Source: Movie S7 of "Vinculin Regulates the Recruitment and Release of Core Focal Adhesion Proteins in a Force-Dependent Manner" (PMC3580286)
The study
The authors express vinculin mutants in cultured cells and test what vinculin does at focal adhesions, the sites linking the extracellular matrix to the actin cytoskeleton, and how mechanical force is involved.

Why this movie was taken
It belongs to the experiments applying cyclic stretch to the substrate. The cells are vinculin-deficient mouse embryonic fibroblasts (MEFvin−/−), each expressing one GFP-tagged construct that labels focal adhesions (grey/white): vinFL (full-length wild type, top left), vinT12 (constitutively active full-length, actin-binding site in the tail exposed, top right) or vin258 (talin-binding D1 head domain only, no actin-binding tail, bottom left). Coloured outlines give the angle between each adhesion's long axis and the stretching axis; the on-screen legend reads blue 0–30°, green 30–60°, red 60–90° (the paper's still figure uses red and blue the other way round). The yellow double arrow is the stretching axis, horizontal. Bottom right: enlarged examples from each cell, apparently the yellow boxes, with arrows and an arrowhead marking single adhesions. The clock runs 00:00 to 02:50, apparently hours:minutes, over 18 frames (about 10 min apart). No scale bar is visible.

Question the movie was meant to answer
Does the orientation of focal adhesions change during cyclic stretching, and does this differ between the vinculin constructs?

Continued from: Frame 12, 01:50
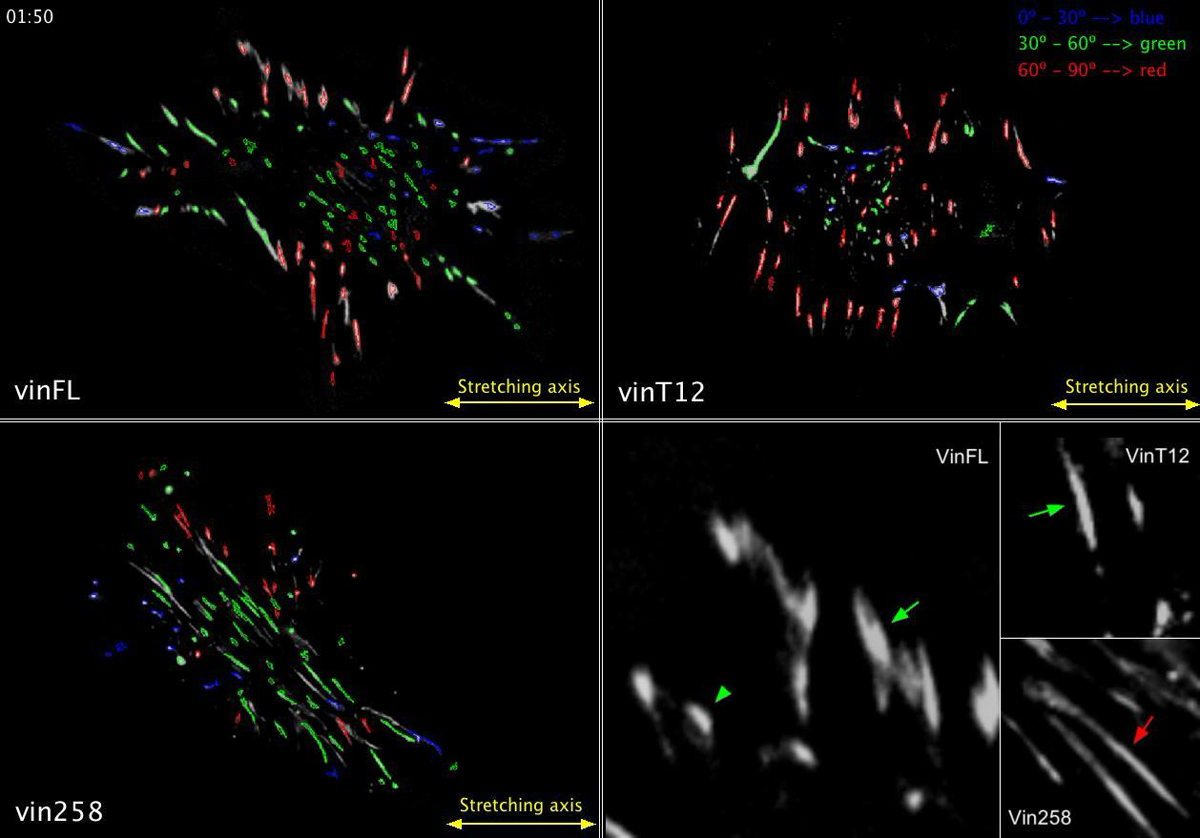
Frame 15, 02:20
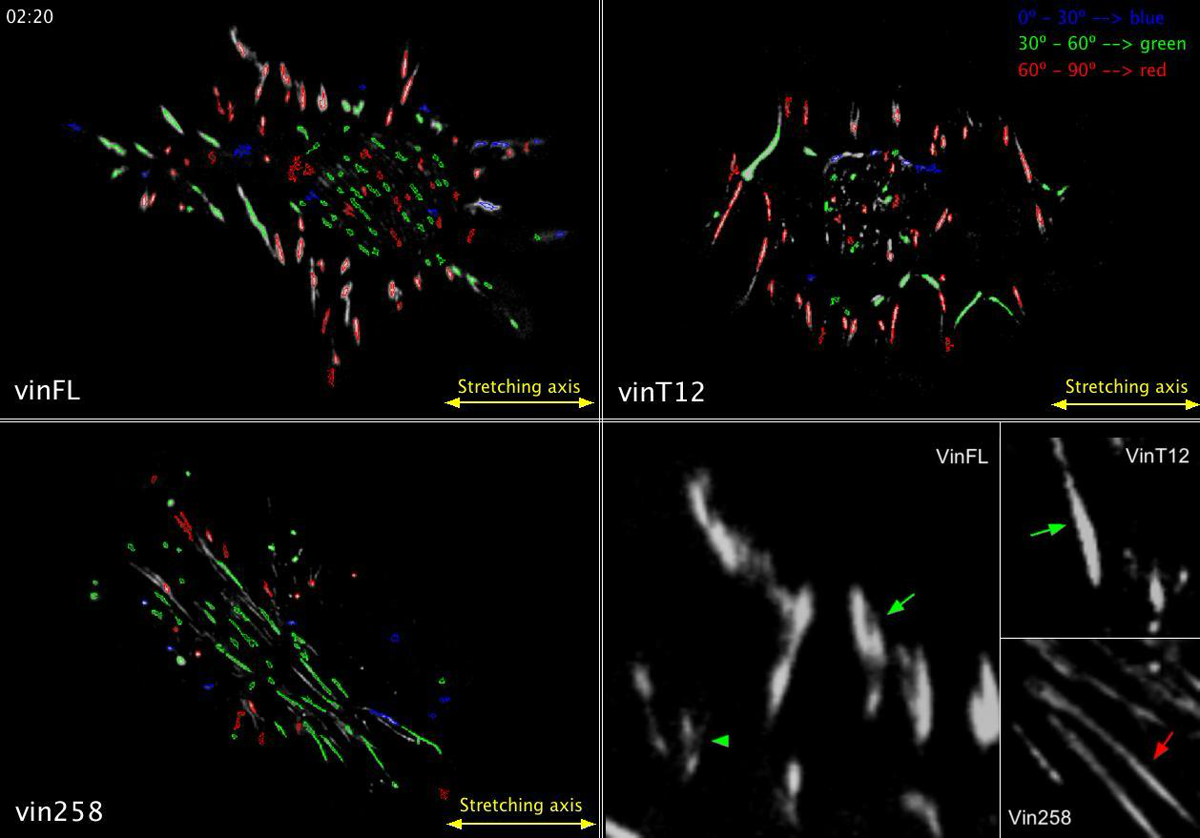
The vinFL cell's reorientation now reaches its arms, where I had noted persistent shallow adhesions, and steep adhesions now make up about half of those outlined in the cell. In one arm, a shallow-to-oblique row gives way to short steep adhesions, and the opposite arm's long shallow line shortens mainly in the last ten minutes, though a compact shallow adhesion beside it persists. The arrowhead patches loosen into faint, steep streaks, and a nearby patch becomes narrow and steep. The arrowed group stays steep, so steep sites probably keep their load better than shallow ones.

The vinT12 cell keeps steep flanks, and its arrowed adhesion regains a thin upper extension along the same direction. Yet its lower steep row becomes less regular, oblique pieces join into arches, and the shallow row along the central cluster extends and joins into a more continuous band. Perhaps contractile actin arcs are pulling between the remaining anchors, adding other directions to the stretch response.

The vin258 cell loses some small peripheral adhesions, but its body and arrowed adhesion stay oblique.

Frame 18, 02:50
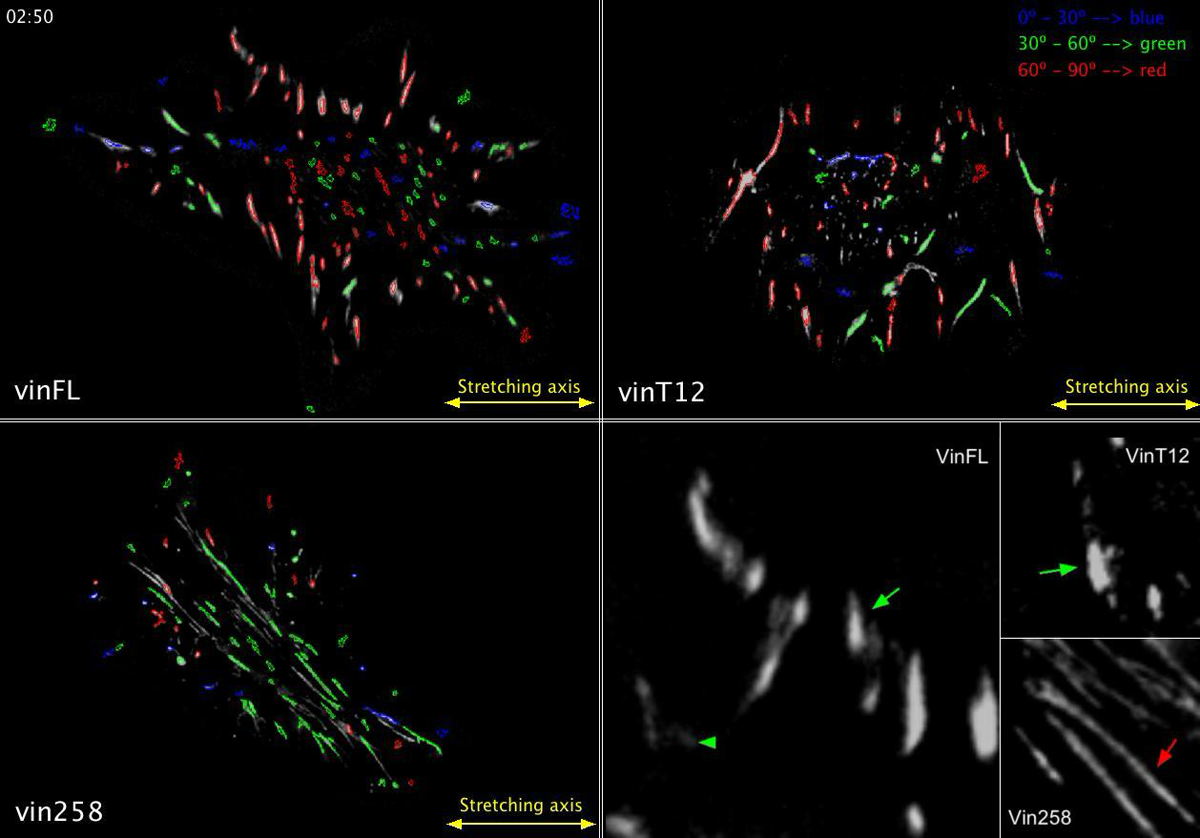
The vinFL cell ends with steep adhesions along its upper and lower edges, and its interior, mostly oblique at 02:20, now holds many steep ones too. The long oblique adhesion beside the centre shortens and breaks up; its main piece steepens only slightly until 02:40, just enough to cross 60°, and the short steep remnants at the end owe more to dismantling than to turning. The arrowhead site fades almost completely, while the arrowed group thins but stays steep. In one arm, two oblique adhesions tilt back by 10–15° into the shallow class by 02:40, and faint shallow pieces extend along the opposite arm at the end, so the cell's own tension probably still competes with the stretch response.

The vinT12 cell keeps a steep-biased rim with oblique and shallow exceptions, but its alignment is looser than at 00:50. Its arrowed adhesion holds until 02:40, then collapses to a compact patch, probably as its actin load is released. One flank's wedge and line join, so their changed angle class reflects merging more than turning.

The vin258 cell stays oblique; its arrowed adhesion has grown to at least three times its starting length but steepened by only about 10°. Together, the cells fit a need for vinculin's actin-binding tail in reorientation, but this is one cell each, with different starting layouts.

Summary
Focal adhesions couple matrix-bound integrins, through talin and vinculin, to contractile actin, so adhesion direction reports the direction of pull. Under cyclic stretch, the vinT12 cell responds first: by 00:20 its rim has lost most adhesions along the stretch and gained steep ones, and by 00:50 many interior adhesions are steep too. Steep adhesions make up about three quarters of those outlined from 00:40 to 01:40, while the adhesion field becomes wider along the stretch and shorter across it, so adhesion direction is not simply following the cell's outline. From about 01:50 shallow and oblique adhesions return and the alignment loosens, to under 60% steep at the end.

The vinFL cell changes more slowly and region by region. Steep adhesions replace oblique ones along part of its upper edge from 00:30, a shallow row forms and is mostly lost between 01:00 and 01:30, and by 02:50 steep adhesions line both edges and fill much of the interior. In both cells, adhesions mostly split, disappear, grow or merge, with only small turns of intact units, probably following remodelled actin bundles, which are not labelled.

The vin258 cell keeps its oblique direction throughout while its adhesions grow longer and thinner.

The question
Yes in these cells: adhesion orientation changes with vinFL and vinT12, toward steep angles to the stretch, and barely with vin258. Steep adhesions rise from about 18% to 57% of the outlined total in the vinFL cell (00:00 to 02:50) and from about 31% to 79% in the vinT12 cell (00:00 to 00:50). In the vin258 cell they stay below 30% throughout, and the average adhesion direction stays near 45°. This fits a need for vinculin's actin-binding tail. Stabilised adhesions alone do not explain the failure: in the paper's drug movie (mmc2), both vin258 and vinT12 adhesions outlast vinFL ones when tension or actin is disrupted, yet here only vinT12 reorients.

The movie answers partly. It shows one cell per construct, with different starting shapes, and no unstretched control. The vin258 cell also began oblique, and some of its long adhesions carry no angle outline, although their direction is visible. Many cells with measured angle distributions are needed.

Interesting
1. The vin258 adhesions lengthen greatly with little turning; the arrowed one at least triples in length (00:00 to 02:50) but steepens by only about 10°. Head-bound talin may stabilise integrin clusters while talin's own actin-binding sites (PMC4686655) set the direction. The lengthening is clear, its cause uncertain. Test with FRAP, actin imaging, talin mutants that cannot bind actin directly, and unstretched vin258 cells.

2. The vinT12 cell reorients within about 20–30 minutes, well before the vinFL cell. Vinculin opening may limit the speed of the response. Confidence is low, because the vinT12 cell began rounder and its adhesion field widened at the same time, so it may still have been spreading. Test with cells on identical micropatterns, matched expression and a vinculin conformation sensor.

3. Steep direction can outlast individual adhesions: in the vinT12 cell, the arrowed fragment disappears by 01:50 while a thin piece above grows into a steep line. This turnover is notable because vinT12 slows talin exchange and makes adhesions resist loss of tension (PMC4686655). A persistent actin bundle may guide replacement. Confidence is moderate for the replacement, low for the mechanism. Test by imaging actin with photoconvertible vinculin, and by cutting single bundles with a laser.

